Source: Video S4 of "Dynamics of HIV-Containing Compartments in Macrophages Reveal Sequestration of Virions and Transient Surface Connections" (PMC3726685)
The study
The authors infect primary human macrophages, differentiated from blood monocytes, with HIV-1 carrying GFP inside the Gag structural protein, and use live imaging and electron microscopy to study the internal compartments that contain virus.

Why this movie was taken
It is one of two photobleaching (FRAP) recordings used to test how mobile Gag-iGFP is in different places in the cell; here the bleached area is in the cytosol, and the companion movie targets a virus-containing compartment. A live macrophage infected for 4 days with the Env-deficient virus HIV Gag-iGFP ΔEnv is filmed by spinning disk confocal microscopy. Single grey-scale panel: brightness is Gag-iGFP fluorescence. The protocol is one image per second for 5 s, a 20 ms bleach at maximum laser power, then one image every 500 ms for 30 s. The printed clock runs from 0 to about 30.4 s. An arrow marks the area to be bleached, and the movie pauses for a few seconds just before bleaching. The scale bar is probably 5 µm, as in the matching figure (not labelled in the frames).

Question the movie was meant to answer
After a small area of cytosol is bleached, does its Gag-iGFP fluorescence change over the following seconds, and if so how, and how fast?

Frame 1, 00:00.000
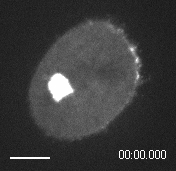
This HIV-1-infected macrophage is making Gag, the structural protein that builds virus particles, and the internal GFP shows where Gag has accumulated. From other work, Gag is translated on free ribosomes, moves through the cytosol as monomers or small complexes, some RNA-bound, then anchors in membrane through its myristate and basic patch and assembles into particles of a few thousand copies. In macrophages, many particles collect in internal compartments, often continuous with the plasma membrane. Without Env, new particles cannot spread infection by the usual route, but Gag assembly does not require Env.

Three pools are visible before the bleach. Dim, nearly even Gag-iGFP fills the cell body, as expected of a dispersed cytosolic pool; a slightly darker central area may be the nucleus or organelles that exclude Gag. One large internal compartment, about 3 µm across if the bar is 5 µm, is saturated with signal, probably from densely packed virus and assembling Gag. Bright spots along one stretch of the cell edge are probably Gag clusters or particles in surface folds.

Bleaching will permanently darken GFP in a small cytosolic area. Because new synthesis and GFP maturation take minutes, any refilling within seconds would mean that unbleached Gag moved in.

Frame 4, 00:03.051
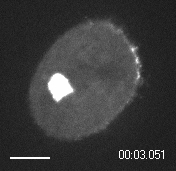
The macrophage's Gag distribution holds steady over these three seconds, before any bleaching. Cytosolic Gag-iGFP stays dim and nearly even in its pattern. Its brightness drifts down by about 5%, and by similar amounts on both sides of the cell, as expected of mild fading or lamp drift rather than Gag leaving one place. A local dark patch after the laser pulse should therefore be judged against distant cytosol in the same image.

The large compartment keeps its angular outline and position, though its saturated signal would hide modest gain or loss of Gag inside. The bright clusters at the cell edge persist in the same stretch and shift only slightly, probably as surface folds flex; that fits Gag held in membrane-bound assemblies rather than drifting freely.

A steady picture does not mean the molecules are still: in the cytosol, diffusing Gag would swap places without altering the average brightness. Only bleaching one patch can reveal that exchange.

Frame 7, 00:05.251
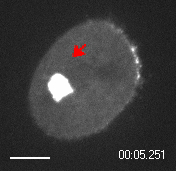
The macrophage's Gag pools have not visibly changed, and this is the last state before the laser pulse. The arrow picks out cytosol a few micrometres from the large compartment and well away from the Gag clusters at the cell edge. Gag-iGFP there is as dim and even as in the neighbouring cytosol, with no visible assembly site, so the bleach should test mainly the dispersed pool.

How long a dark patch lasts will depend on what carries the Gag. Freely diffusing monomers or small complexes, which in other work move at roughly a few square micrometres per second, could cross a micrometre-sized patch in a fraction of a second, so much of the refilling might be over by the first image. Gag held on membranes or in large assemblies would leave a lasting dark patch. The compartment and edge clusters, still in place, serve as unbleached references within the same cell.

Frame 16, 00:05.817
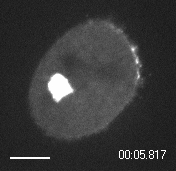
The laser pulse has destroyed GFP on part of the macrophage's cytosolic Gag, leaving a dim patch roughly 2 µm across beside the arrow's target, between the large compartment and the cell edge. The Gag itself presumably remains, but is now invisible. At its centre the patch keeps only about half the fluorescence of distant cytosol. The compartment and the surface clusters keep their shape and place. Cytosol on the far side of the cell also reads about 7% dimmer. A similar step follows the bleach in the companion recording, which hit the compartment instead, so it probably comes from the imaging or stray laser light, not from Gag movement.

The patch is soft-edged, still above the darkness outside the cell, and it grades into the cytosol toward the slightly darker central area. This fits mobile Gag already mixing, with bleached molecules moving out and fluorescent ones moving in during the fraction of a second since the pulse. One frame cannot prove that: a brief pulse may bleach incompletely, and the laser's own profile blurs the border. Nor can it separate slow Gag from ordinary diffusion caught partway. The patch's fate over the next frames will distinguish mobile from held Gag.

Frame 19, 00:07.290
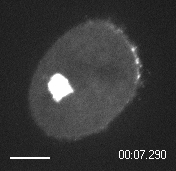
Fluorescent Gag from the surrounding cytosol is refilling the bleached area, regaining about two-thirds of the lost contrast in about 1.5 s. Nearly half returns within the first half second. That is too fast for new Gag synthesis and GFP maturation, so unbleached molecules must have moved in while bleached ones dispersed. Recovery is not complete: the site still has only about 80% of the fluorescence of distant cytosol, and the compact patch has become a shallow dip about 5 µm wide. The dip broadens as it fades while its total loss stays roughly constant, and its centre does not travel, which favours diffusion over bulk flow.

This spreading gives a diffusion coefficient of roughly 1 µm²/s. In other work, mobile cytosolic Gag moves at about 2.4 µm²/s (PMC5977243) and full-length HIV-1 RNA at only about 0.1 µm²/s (PMC7667035). Most of this Gag is therefore probably in small complexes or only briefly bound, rather than riding on whole viral genomes.

The central darker band persists, so it probably marks structures that hold less Gag. The compartment and edge clusters keep their places, consistent with assembled Gag, though only bleaching them would test exchange there.

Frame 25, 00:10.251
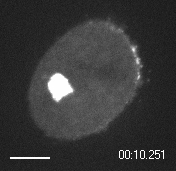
The macrophage's cytosolic Gag is completing its redistribution: over these three seconds the bleached site climbs from about 80% to about 92% of the fluorescence of distant cytosol, bringing recovery to roughly nine-tenths by 4.5 s after the pulse. Recovery is thus fast at first and then slower. The slow part does not require a second, sluggish Gag pool, because the dip has widened to about 7 µm and the same diffusion takes longer to even out a broad, shallow deficit. A large fraction of Gag held on membranes or fixed structures would have left a compact dim patch instead, and none is seen, although a small held fraction could escape notice.

Bleached Gag is still present but has spread several micrometres by now. The patch covered only a few percent of the cell's area in this plane, so once mixed it should lower the whole cell by little.

The compartment and edge clusters hold their places. One faint Gag spot about 1 µm outside the clusters and another just off the smoother edge below them each stay within about 0.3 µm, which suggests virus particles or Gag assemblies held at the surface. A third, at the lower end of the clusters, moves about 1 µm within a second or two.

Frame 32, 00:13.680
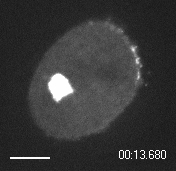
The macrophage's cytosolic Gag is close to fully mixed: about 8 s after the pulse, the bleached site holds at about 93% of distant cytosol, while the few micrometres around it still creep up by about 2%. This is the tail of the broad dip spreading through the cell, and no separate slow phase of recovery stands out at the site. The darker central band fails to fill in, which fits structures that exclude Gag rather than bleached cytosol.

The compartment and edge clusters keep their places. A faint Gag spot about 1 µm outside the clusters stays within roughly 0.2 µm through the whole interval. It is probably tethered or carried on a thin protrusion, since a free virus-sized particle in medium would typically wander several micrometres in this time. A second spot, at the lower end of the clusters, shifts by about 0.8 µm in half a second, then lingers there and changes brightness, so it is more loosely held or is more than one particle. The spot just off the smooth edge below fades out early in the interval. Such dimming and return fit movement through the focal plane, and give no evidence of release.

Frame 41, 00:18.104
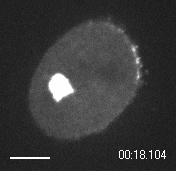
The macrophage's cytosolic Gag levels off about 12.5 s after the pulse: the bleached site gains a last few percent and reaches about 96% of distant cytosol, within the ordinary variation between one cytosolic spot and another. No dim patch returns, which leaves little room for a large held or slowly exchanging Gag pool. Molecules are presumably still swapping places, but with bleached and fluorescent Gag mixed, that no longer changes the picture.

The compartment and edge clusters persist. A very faint Gag spot recurs at one place on the otherwise smooth stretch of cell edge below the clusters, perhaps a small membrane-bound assembly. It is barely above noise, and since HIV-1 particle assembly takes minutes in other cells, its appearance within seconds more likely reflects focus than growth.

The spot outside the clusters fades almost to nothing at about 16 to 17 s and a spot then brightens again within about 0.5 µm. This fits one tethered particle leaving and re-entering focus, though the gap means it could be a different one.

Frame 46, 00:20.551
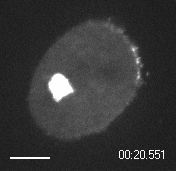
The macrophage's cytosolic Gag stays level about 15 s after the pulse. The bleached site still matches its surroundings to within a few percent, so nothing here changes the picture of a mostly mobile pool that mixed over the first several seconds. The large compartment and edge clusters stay in place.

The more informative behaviour is at the surface. One Gag spot about 1 µm outside the clusters can be followed through the whole interval, and it shifts by only about 0.3 µm in 2.5 s while growing brighter. A free virus-sized particle in medium would typically wander several micrometres in that time, so this spot is probably held, perhaps as a particle on a thin protrusion too dim to see. Its brightening more likely reflects movement into focus than added Gag. Being held at the surface says nothing about whether the particle has been released from it.

The faint spot on the smooth edge below the clusters flickers but keeps its place, which favours a small membrane-bound Gag assembly over noise.

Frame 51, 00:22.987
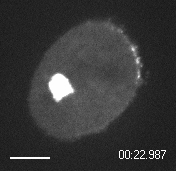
The macrophage's cytosolic Gag shows no further change about 17.5 s after the pulse. The bleached site still matches its surroundings to within a few percent, as expected once the mixing of the first several seconds is over. The darker central band also persists; in the companion recording of what appears to be the same cell, a well-defined round dark area sits there, so it is probably the nucleus, which holds less Gag. The large compartment and edge clusters keep their places, although unchanged brightness cannot show whether Gag enters or leaves them.

The Gag spot just outside the clusters dims sharply within half a second, then stays faint and somewhat blurred within a few tenths of a micrometre of where it was. A quick dimming without sideways travel probably means it moved partly out of the focal plane, perhaps as a thin protrusion swayed. Its continued confinement supports tethering, and the dimming is not evidence of release.

The faint spot on the smooth edge below the clusters still flickers in place, near the limit of detection.

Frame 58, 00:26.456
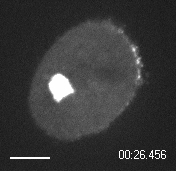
The macrophage's cytosolic Gag remains evenly mixed about 21 s after the pulse. The plateau now spans more than half of the recovery period, with neither late brightening nor a returning dark patch, so the visible exchange was confined to roughly the first ten seconds, and most of it to the first two.

At the surface, the Gag spot on the smooth edge below the clusters brightens at about 24 s and mostly stays brighter through the rest of this interval, always within about 0.2 µm of the same place. That makes a real, membrane-held Gag assembly or particle more likely than noise. The rise takes only about half a second, far faster than the minutes that particle assembly takes in other cells, so it fits a small focus change and is not evidence of growth.

Faint Gag spots also persist just outside the clusters with little displacement, consistent with tethering. The compartment and edge clusters keep their places while cytosolic Gag mixes, although their internal exchange remains untested here.

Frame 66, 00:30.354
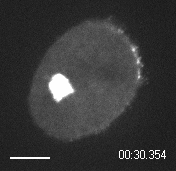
The macrophage's cytosolic Gag ends the recording evenly mixed, about 25 s after the pulse, with the bleached site at about 96 to 97% of distant cytosol. Most of this dispersed pool is therefore mobile: it regained two-thirds of the lost contrast in about 1.5 s and levelled off within about 10 s, too fast for new synthesis. A held fraction of a few percent could still be hidden in the small remaining difference.

At the surface, the Gag spot followed outside the clusters fades out at about 27 s, close to where it had been held, so a move out of focus is likelier than escape, though loss of the particle cannot be excluded. Dim Gag signal fringes the lower end of the edge clusters, and a short, thin projection stands beyond their upper end. Both were there from the start, and both fit surface folds or protrusions holding Gag or particles. A second, very faint spot shows in the last 1.5 s about 0.5 µm outward from the smooth-edge spot; movement into focus explains it more readily than budding.

The compartment and clusters keep their places, but this recording does not test whether their Gag exchanges with the cytosol.

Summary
This macrophage, infected for 4 days, keeps Gag in three pools: a dim cytosolic pool, one large, very bright internal compartment about 3 µm across, and clusters along one stretch of the cell edge. From other work, cytosolic Gag moves as monomers or small complexes until it anchors in membrane and assembles into particles. Before the bleach (0 to 5.25 s) all three pools keep their pattern. The pulse falls between 5.25 and 5.82 s, and at 5.817 s a soft-edged patch about 2 µm wide, with about half the fluorescence of distant cytosol, lies between the compartment and the cell edge. Unbleached Gag restores about two-thirds of the lost contrast by 7.290 s and about nine-tenths by 10.251 s, and the site is level from about 15 s to the end. The dip broadens as it fades, without travelling, which favours diffusion over flow. Meanwhile the compartment and clusters keep their places, consistent with assembled Gag, though their exchange was not tested here.

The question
Yes: after bleaching, cytosolic Gag-iGFP fluorescence recovers quickly and almost completely. Relative to distant cytosol, the site goes from about 50% at 5.817 s to 70% at 6.31 s, 81% at 7.290 s and 92% at 10.251 s, then levels at about 96%. Half of the recovery is over about 0.6 s after the first post-bleach image. New synthesis is too slow to explain this, so fluorescent Gag moved in from nearby cytosol, and most of the pool is mobile. The spreading of the dip gives a diffusion coefficient of roughly 1 µm²/s, below the 2.4 µm²/s reported for mobile cytosolic Gag (PMC5977243) but about ten times that of full-length HIV-1 RNA (PMC7667035). The values remain approximate, because exchange had begun before the first post-bleach image and this is one cell in one plane. The whole cell also reads about a tenth dimmer after the pulse. A similar step follows the bleach in the companion recording, where the cytosol regains its brightness minutes later, so it is probably an imaging effect rather than lost Gag. A held fraction of a few percent cannot be excluded.

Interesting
1. The compartment behaves very differently in the companion recording, which appears to show the same cell. There a bleached tail of the compartment stays dark for the rest of the first 30 s while cytosolic Gag, in this movie, refills in seconds. Here the compartment has the shape of that later, tail-less one, so this movie was probably taken afterwards and the true compartment is probably larger than its bright part. I am confident of the contrast in mobility and moderately confident of the order. Acquisition times and a membrane marker for the compartment would settle it.

2. Faint Gag spots sit up to about 1 µm outside the clusters. One moves only about 0.3 µm in 2.5 s (to 20.551 s), and is held near one place until it fades at about 27 s, so it is probably tethered, perhaps on a thin protrusion. My confidence is moderate, because spots fade in and out of focus. A membrane dye, correlative electron microscopy and tetherin depletion would separate filopodial particles from tetherin-held virus.

3. A slightly darker central band persists before and after the bleach and never fills in. The companion recording shows a round dark area there, so it is probably the nucleus seen near its top or bottom. Its persistence is clear, and its identity is likely but unlabelled. A nuclear dye with a z-stack would confirm it, and bleaching it would show whether its remaining signal, perhaps from cytosol above or below, exchanges.

